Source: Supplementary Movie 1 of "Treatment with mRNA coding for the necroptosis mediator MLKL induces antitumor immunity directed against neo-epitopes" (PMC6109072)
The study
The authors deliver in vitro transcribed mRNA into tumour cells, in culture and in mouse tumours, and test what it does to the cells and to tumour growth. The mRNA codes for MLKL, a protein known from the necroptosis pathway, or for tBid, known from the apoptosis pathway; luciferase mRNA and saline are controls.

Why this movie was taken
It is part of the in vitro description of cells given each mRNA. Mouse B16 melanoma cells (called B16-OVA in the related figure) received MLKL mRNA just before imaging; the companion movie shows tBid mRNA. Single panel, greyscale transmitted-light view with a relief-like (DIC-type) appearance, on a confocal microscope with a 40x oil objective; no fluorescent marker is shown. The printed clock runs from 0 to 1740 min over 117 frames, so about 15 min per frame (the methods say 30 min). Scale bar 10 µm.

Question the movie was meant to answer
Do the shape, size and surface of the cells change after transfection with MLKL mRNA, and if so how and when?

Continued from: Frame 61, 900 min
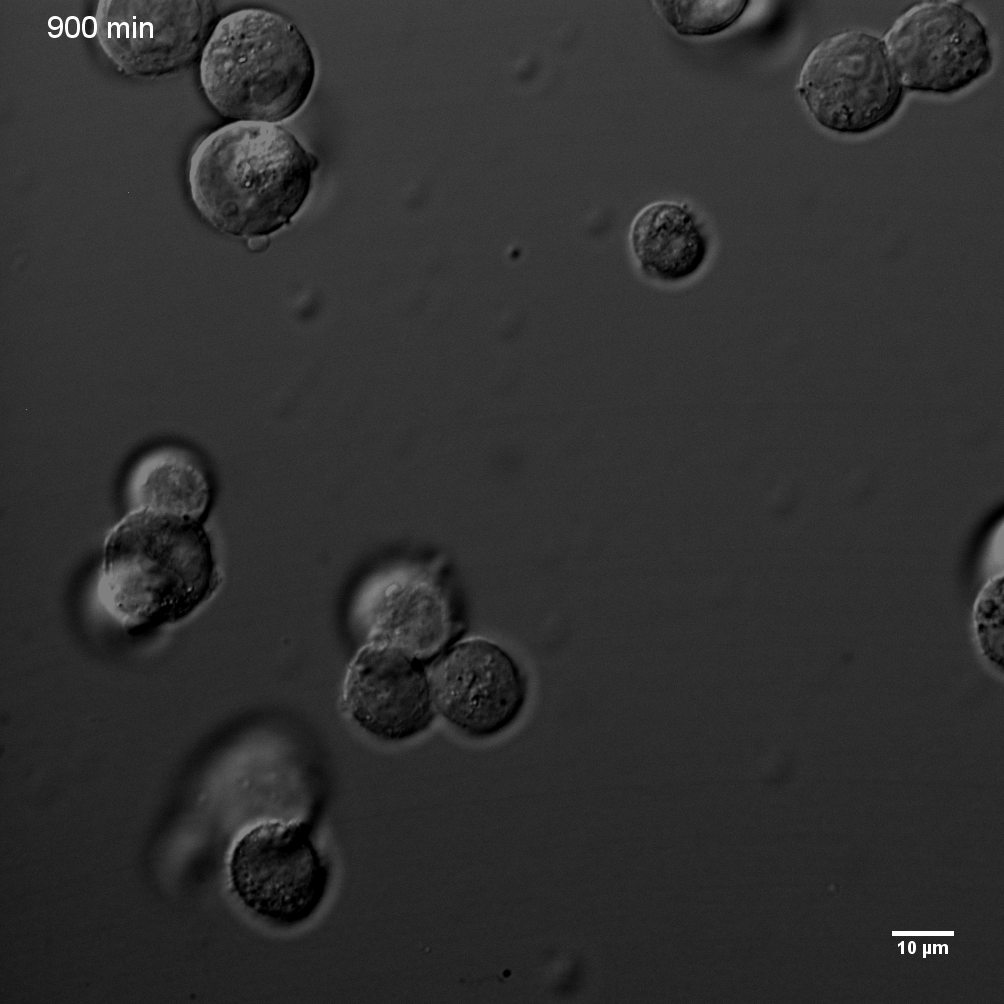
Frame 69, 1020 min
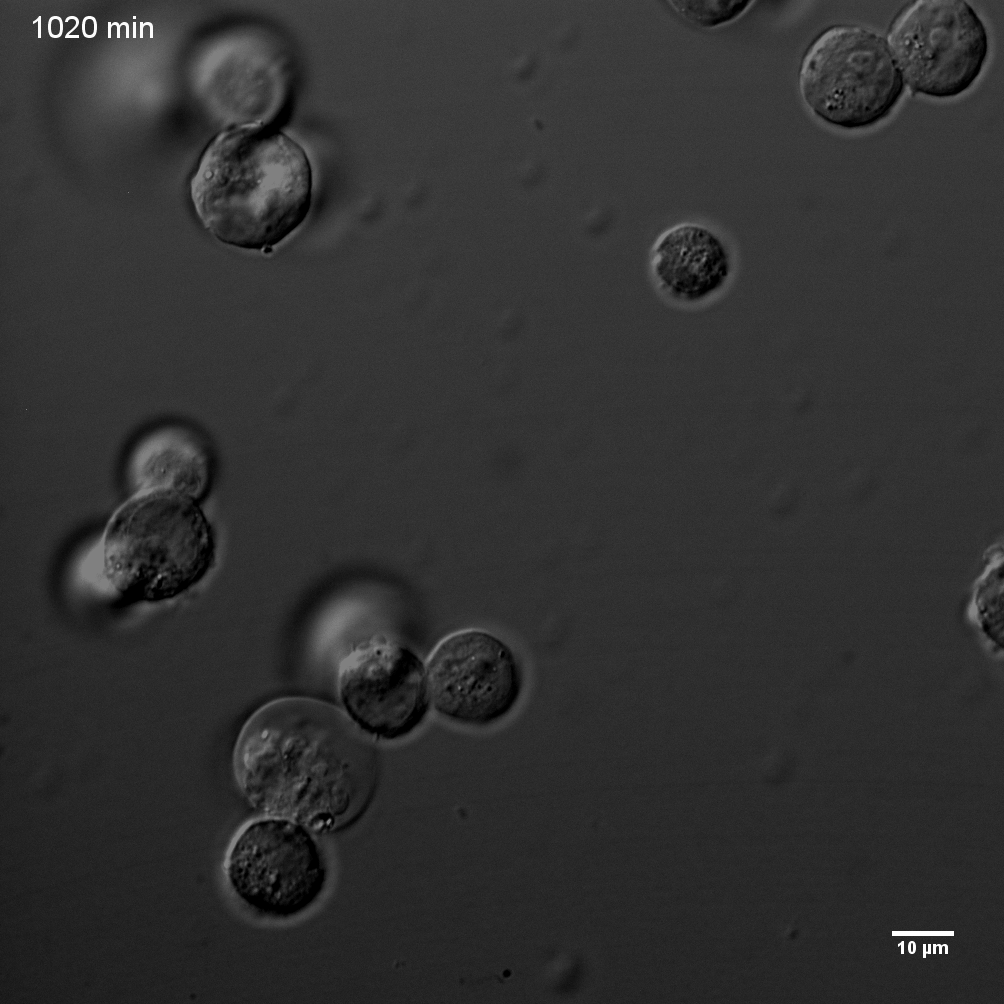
One melanoma cell is now swelling in the way expected when the plasma membrane leaks, the clearest necrosis-like change so far. The blurred companion of the lowest cell comes into focus at 915 min with its own scattered granules, still joined to the lowest cell, which stays compact and about 15 µm wide. At 945 min granules fill the swelling cell nearly to its edge. At 975 and 1005-1020 min a clear crescent separates the membrane from a clumped granular interior, and the outline grows from about 20 to 23 µm, although both vary as the cell rolls.

Sodium and water entry probably dilutes the cytosol, pushing the membrane off a failing cortex. The outline remains continuous, so gross rupture is not seen. MLKL fits, but any necrosis would look similar.

A bubble cluster appears on opposite sides of this cell at 915 and 960-975 min: blebs on a rolling cell, or loose fragments.

Other cells keep their size; the left group's blebs at 975 min largely subside, while the right-edge cell turns rough by 1005 min. Injury is asynchronous.

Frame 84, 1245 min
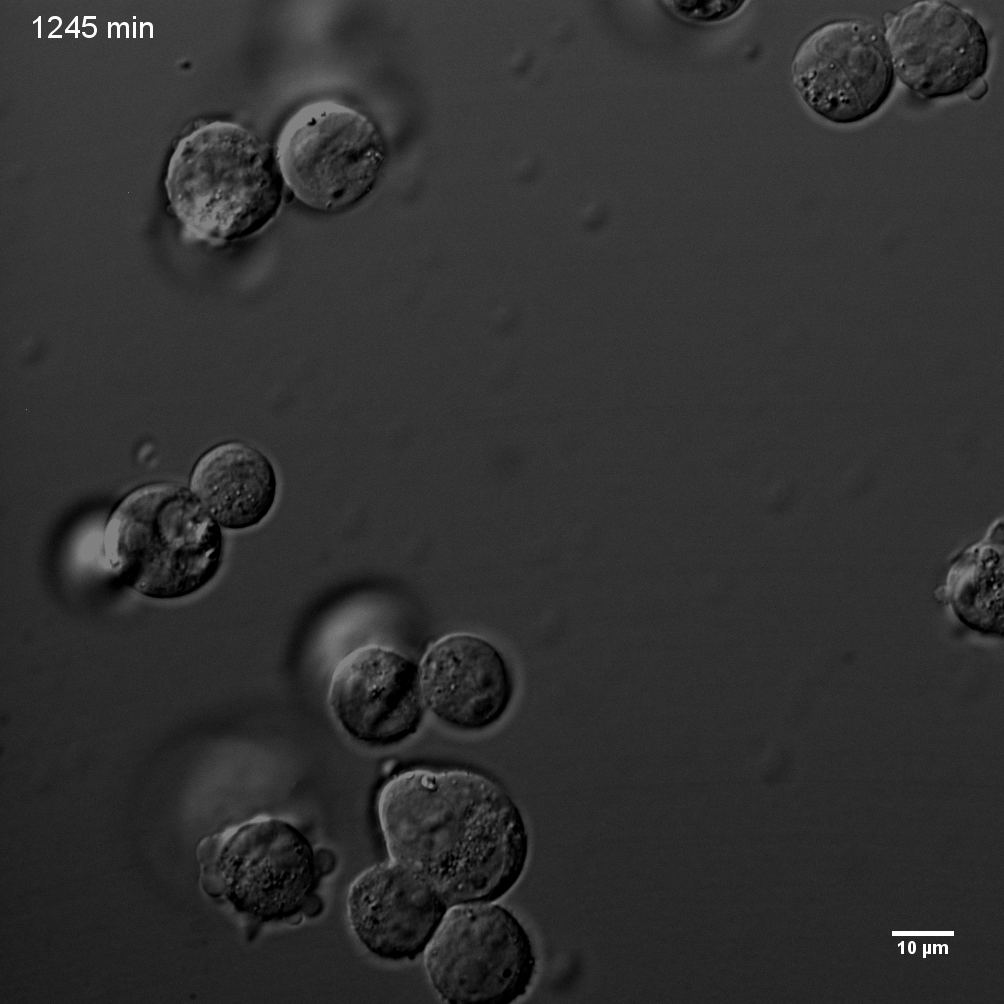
The swelling cell stays badly leaky, but nothing here shows that it bursts. Its clear rim narrows and the outline drops to about 19-20 µm by 1095 min, then both widen again at 1140 min to about 22-23 µm; rolling could explain this as well as volume change. From 1170 min the outline blurs around coarse granules, and by 1200 min only a faint disc remains, yet granules show again at 1215 min before blurring once more. The cell has therefore probably lifted, and its membrane cannot be judged. The bubble cluster shifts around it, then disappears, favouring loosely attached fragments over its own blebs.

The lowest cell, compact until 1170 min, turns knobbly by 1200 min and is ringed with blebs up to about 5 µm wide by 1245 min. Its body barely swells, so cortical contraction or early apoptosis competes with MLKL leakage.

The left group's larger cell acquires round compartments, small and clustered at its edge by 1080-1095 min; one grows from about 5 µm at 1125-1140 min to 8 µm by 1230 min. Growth at the periphery fits a vacuole. Elsewhere the right pair keeps its volume and visible nuclei. The small dark cell reaches the upper-right pair at 1185 min and is gone by 1200 min, and a group of newcomers arrives by 1245 min, probably by drift.

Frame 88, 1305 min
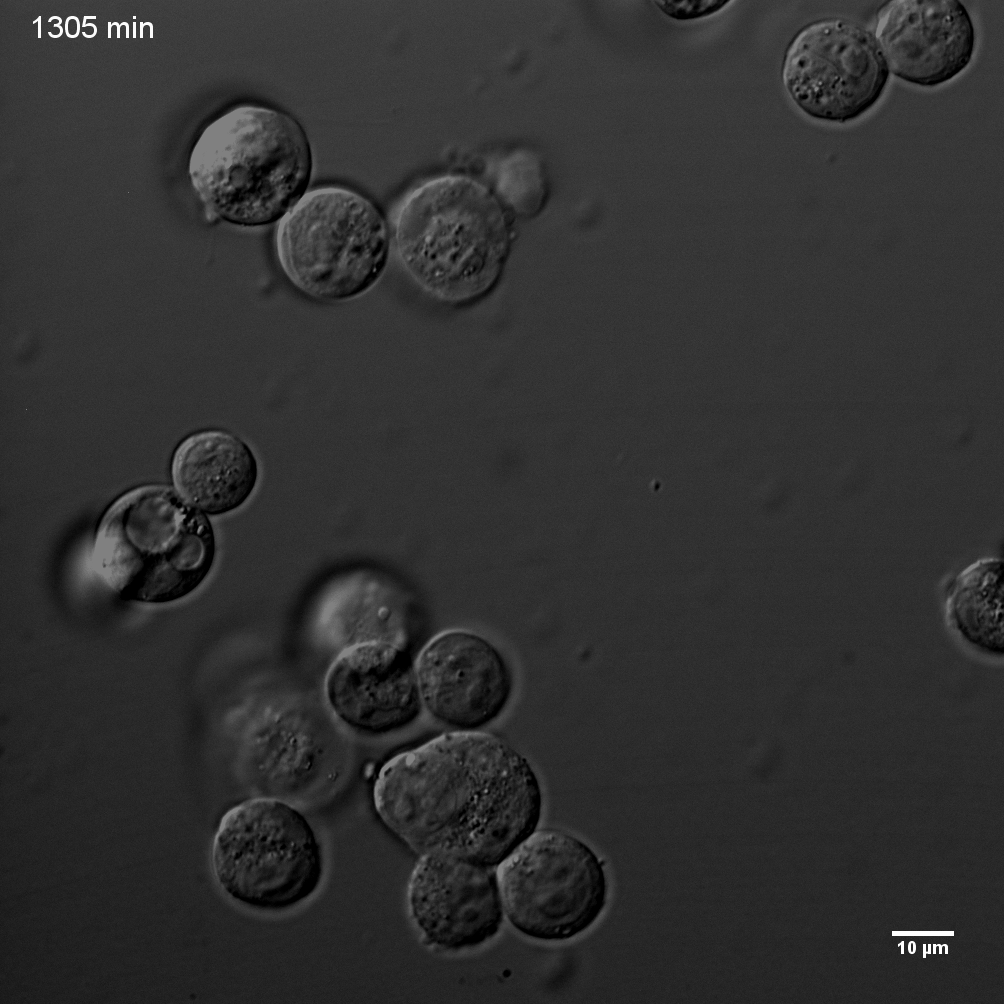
The lowest cell still controls its surface: its ring of blebs thins from 1260 min and is gone by 1305 min, leaving a smooth body about 17 µm wide. Its cortex has probably re-formed and pulled the membrane in, so that blebbing was not terminal. The right-edge cell also smooths.

The swelling cell is in focus at 1275 min, still roughly 22 µm wide with a traceable outline, so it had not burst. Its wide clear rim and clumped granules persist, consistent with a leaky, possibly already dead cell, though small membrane holes would be invisible here.

Beside the upper pair, a ragged, many-lobed sheet with granules appears at 1275-1290 min. By 1305 min a pale cell about 18 µm wide, with central granules and a clear rim, sits there with a blurred, ragged appendage. One cell blebbing or spreading wildly and then rounding would fit, as would an intact cell beside a collapsed one; continuity is unclear, so leakage is only a suspicion.

The left group's larger cell enlarges its compartment to about 9 µm, and a second one below it rounds up to about 5 µm. This favours vacuolation, perhaps endolysosomal or macropinocytic, without whole-cell swelling.

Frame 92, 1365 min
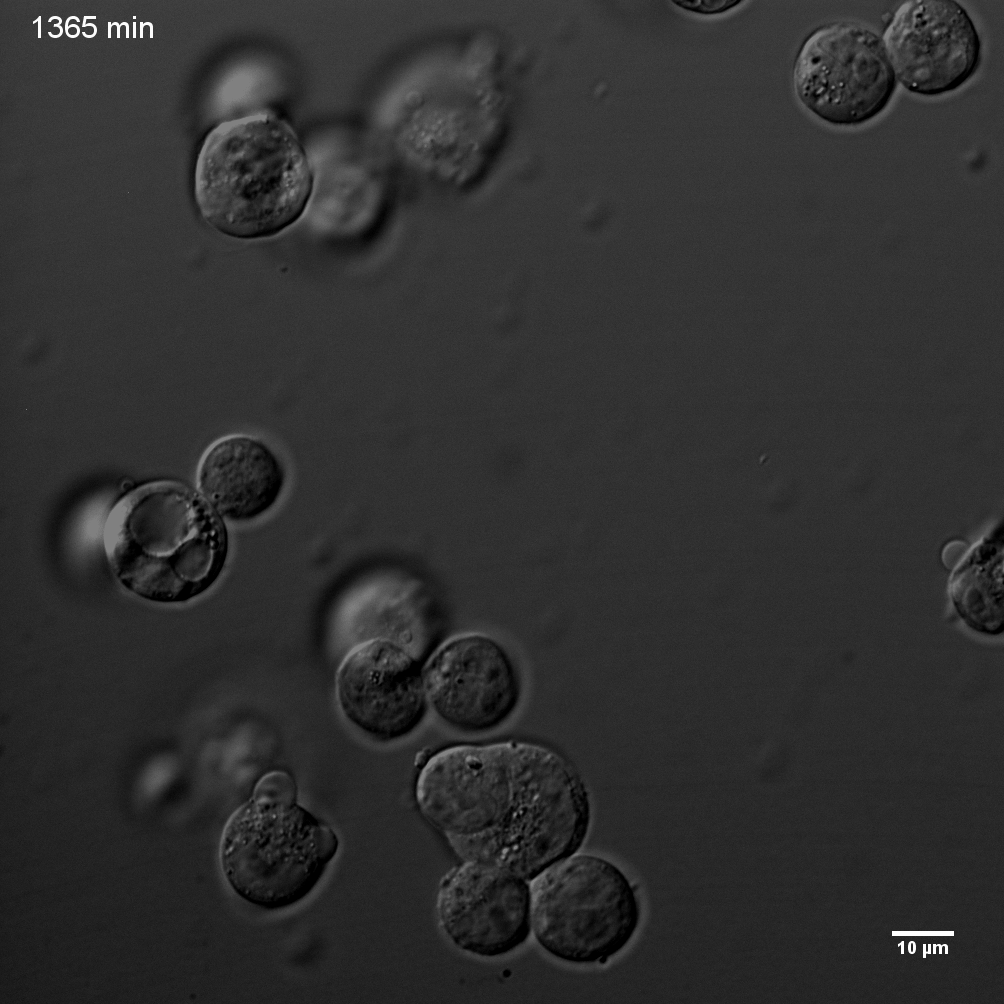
The left group's vacuolated cell is redistributing fluid inside itself without swelling. Its main compartment grows from about 9 to 11 µm and the second one enlarges too, while the cell stays about 19-20 µm wide and its dark granules crowd into the cytoplasm between them. Endolysosomal or macropinocytic fusion and water uptake would fit; an MLKL-perforated plasma membrane should instead swell the whole cell.

The lowest cell blebs again: small bulges from 1320 min give way to shifting ones, and by 1365 min a bleb about 6 µm wide caps a body still near 17 µm. Its cortex probably fails locally and repeatedly. The right-edge cell also blebs anew.

The pale upper-cluster cell carries large, clear bubbles at 1335-1350 min, probably blebs. Its granules nearly reach its edge at 1350 min, weakening my leaky-cell reading, but it then blurs.

The swelling cell keeps a faint rim around its granules to about 1335 min and then blurs altogether, which says only that it has left focus, not that it has broken down.

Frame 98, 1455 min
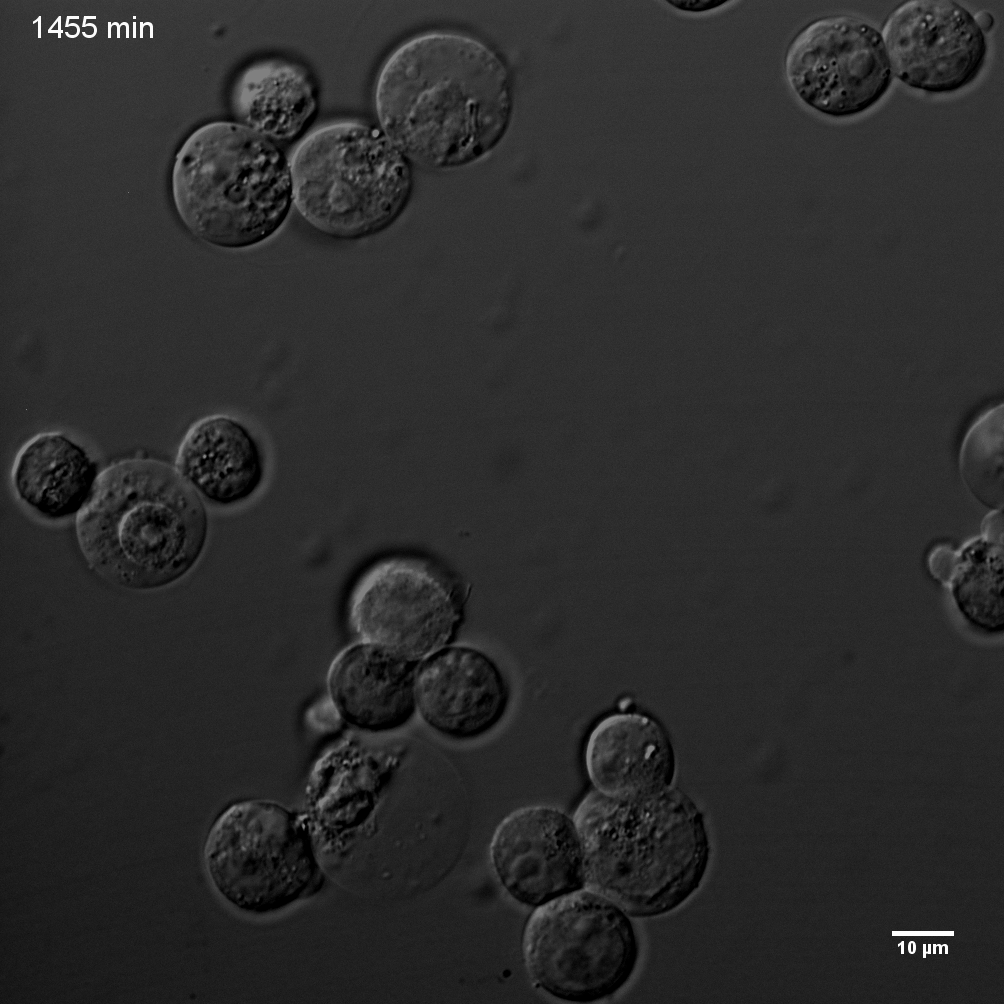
Swelling injury now affects several melanoma cells, so loss of membrane control is spreading but remains asynchronous. The left group's vacuolated cell is the clearest. Its compartments persist to 1410 min and are gone by 1425 min, when the cell looks narrower, about 17 µm; by 1440-1455 min it is pale and about 21 µm wide, with a roughly 10 µm nucleus-like body at its centre. The vacuoles probably emptied or collapsed just before fluid entered through the plasma membrane and diluted the cytosol; MLKL fits, but is not proven.

The long-swollen cell, still joined to the lowest cell, reappears at 1380 min as a faint balloon about 26 µm across with organelles collapsed to one side, and keeps that form to 1455 min. A membrane this pale has probably let out much of the cytosol. A pale cell with a clear envelope also enters at the right edge from 1395 min. The pale upper-cluster cell rounds up and widens from about 20 to 22 µm between 1395 and 1455 min, its granules clumping off-centre, reviving my leaky-cell reading.

Among the lower-right newcomers, a cell about 14 µm wide slides off the largest one and keeps a sharp edge. The lowest cell blebs again at 1425 min but smooths by 1455 min; compact neighbours also persist.

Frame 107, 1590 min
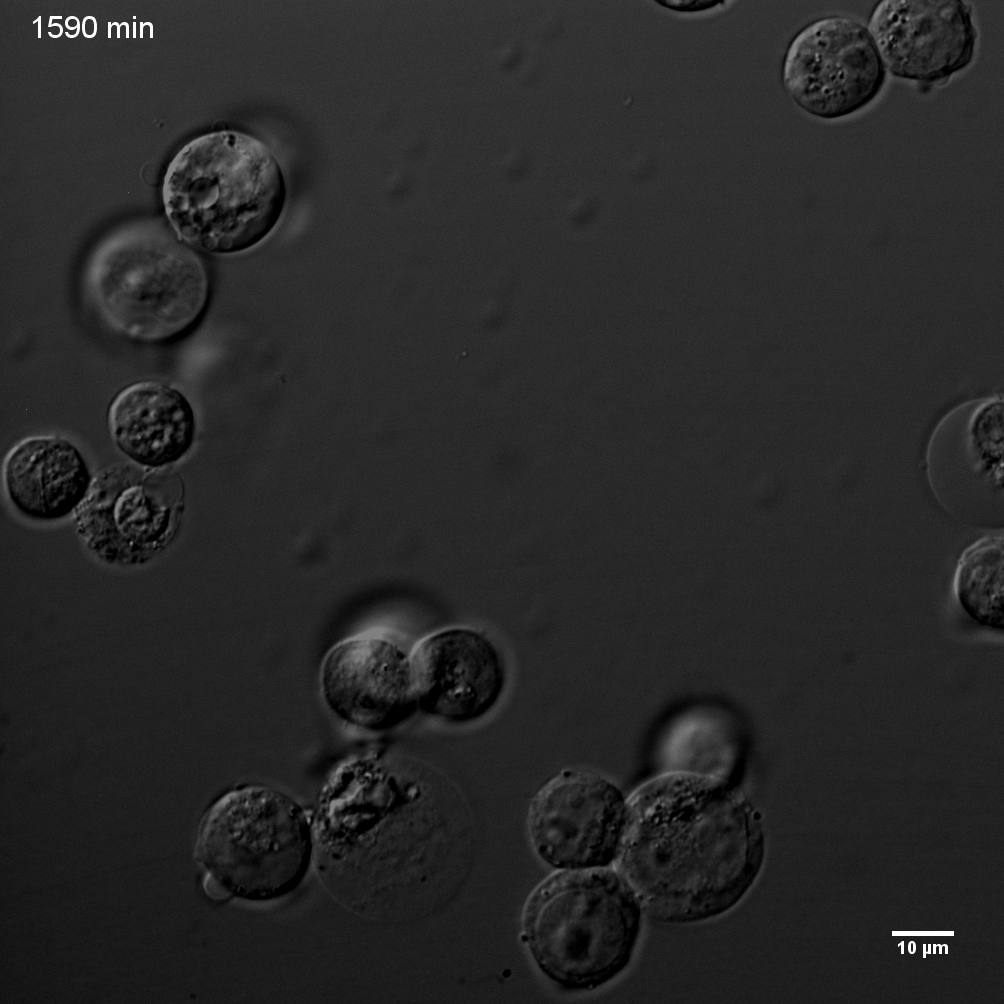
Two swollen cells probably lyse in this interval, the strongest sign yet that membrane leakage here can end in rupture. The left group's pale cell turns coarsely granular between 1470 and 1485 min, and by 1590 min it has shrunk from about 21 to 17 µm, with a crumpled, smaller nucleus and a thin, clear bubble beside it. The upper cluster's pale cell stays smooth-edged and about 22 µm wide to 1545 min; at 1560-1575 min a ragged ghost full of coarse granules hangs in its place on the same neighbour, then blurs. Swelling followed by loss of the smooth edge fits osmotic lysis and loss of cytosol, with the organelles left behind, although each break falls between frames.

At the right edge, a pale cell shows a clear envelope with organelles packed to one side, much like the long-swollen cell, whose balloon stays near 26-27 µm. That stable size suggests its osmotic gradient has dissipated. The lower-right group's largest cell widens from about 21 to 24 µm, a slower swelling; the smooth contour inside its edge may be the envelope of a large nucleus.

The lowest cell still blebs and smooths around a body near 18 µm. MLKL remains a plausible but untested cause.

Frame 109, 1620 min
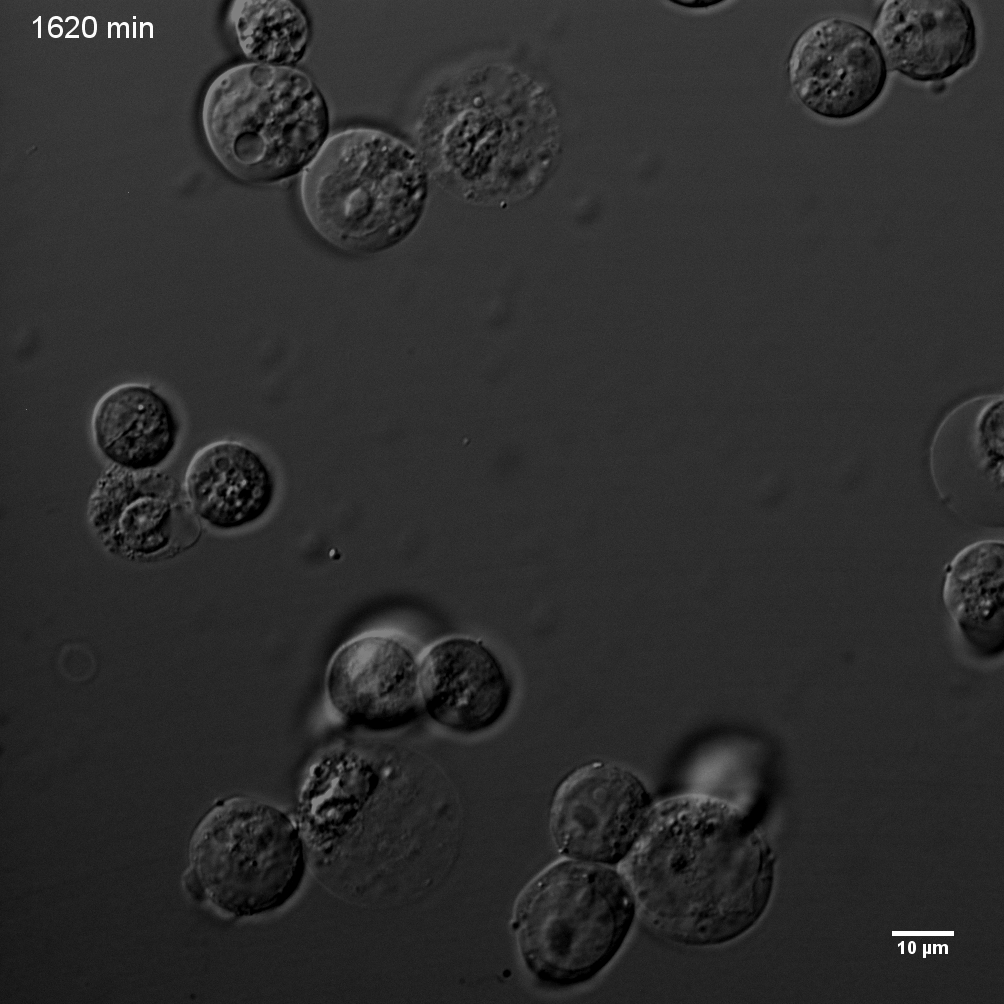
Two lysed cells now persist as remnants beside intact ones. The upper group's ghost is back in focus at 1605-1620 min, still attached to the same neighbour, with a ragged edge, coarse scattered granules and a central clump that may be its collapsed nucleus. Its outline reads about 21 and then 23 µm, but a torn, flattened body that turns and changes focus cannot show renewed swelling. The smooth membrane has not re-formed, which supports lysis.

Its two neighbours, both near 20 µm, keep sharp borders. One contains a smooth compartment about 5 µm wide, probably a vacuole. The other is pale with granules crowded to one side, but the pale part holds a smooth inner contour around a nucleolus-like body, so it may be a large nucleus rather than diluted cytosol.

In the left group the collapsed cell keeps its crumpled nucleus and clear bubble, with no reswelling, which also supports lysis. Two compact cells shift around it intact.

The lower-right group's largest cell stays near 23-24 µm, so its swelling has slowed, and the lowest cell's bleb shrinks again. Injury therefore remains asynchronous, and MLKL's role untested.

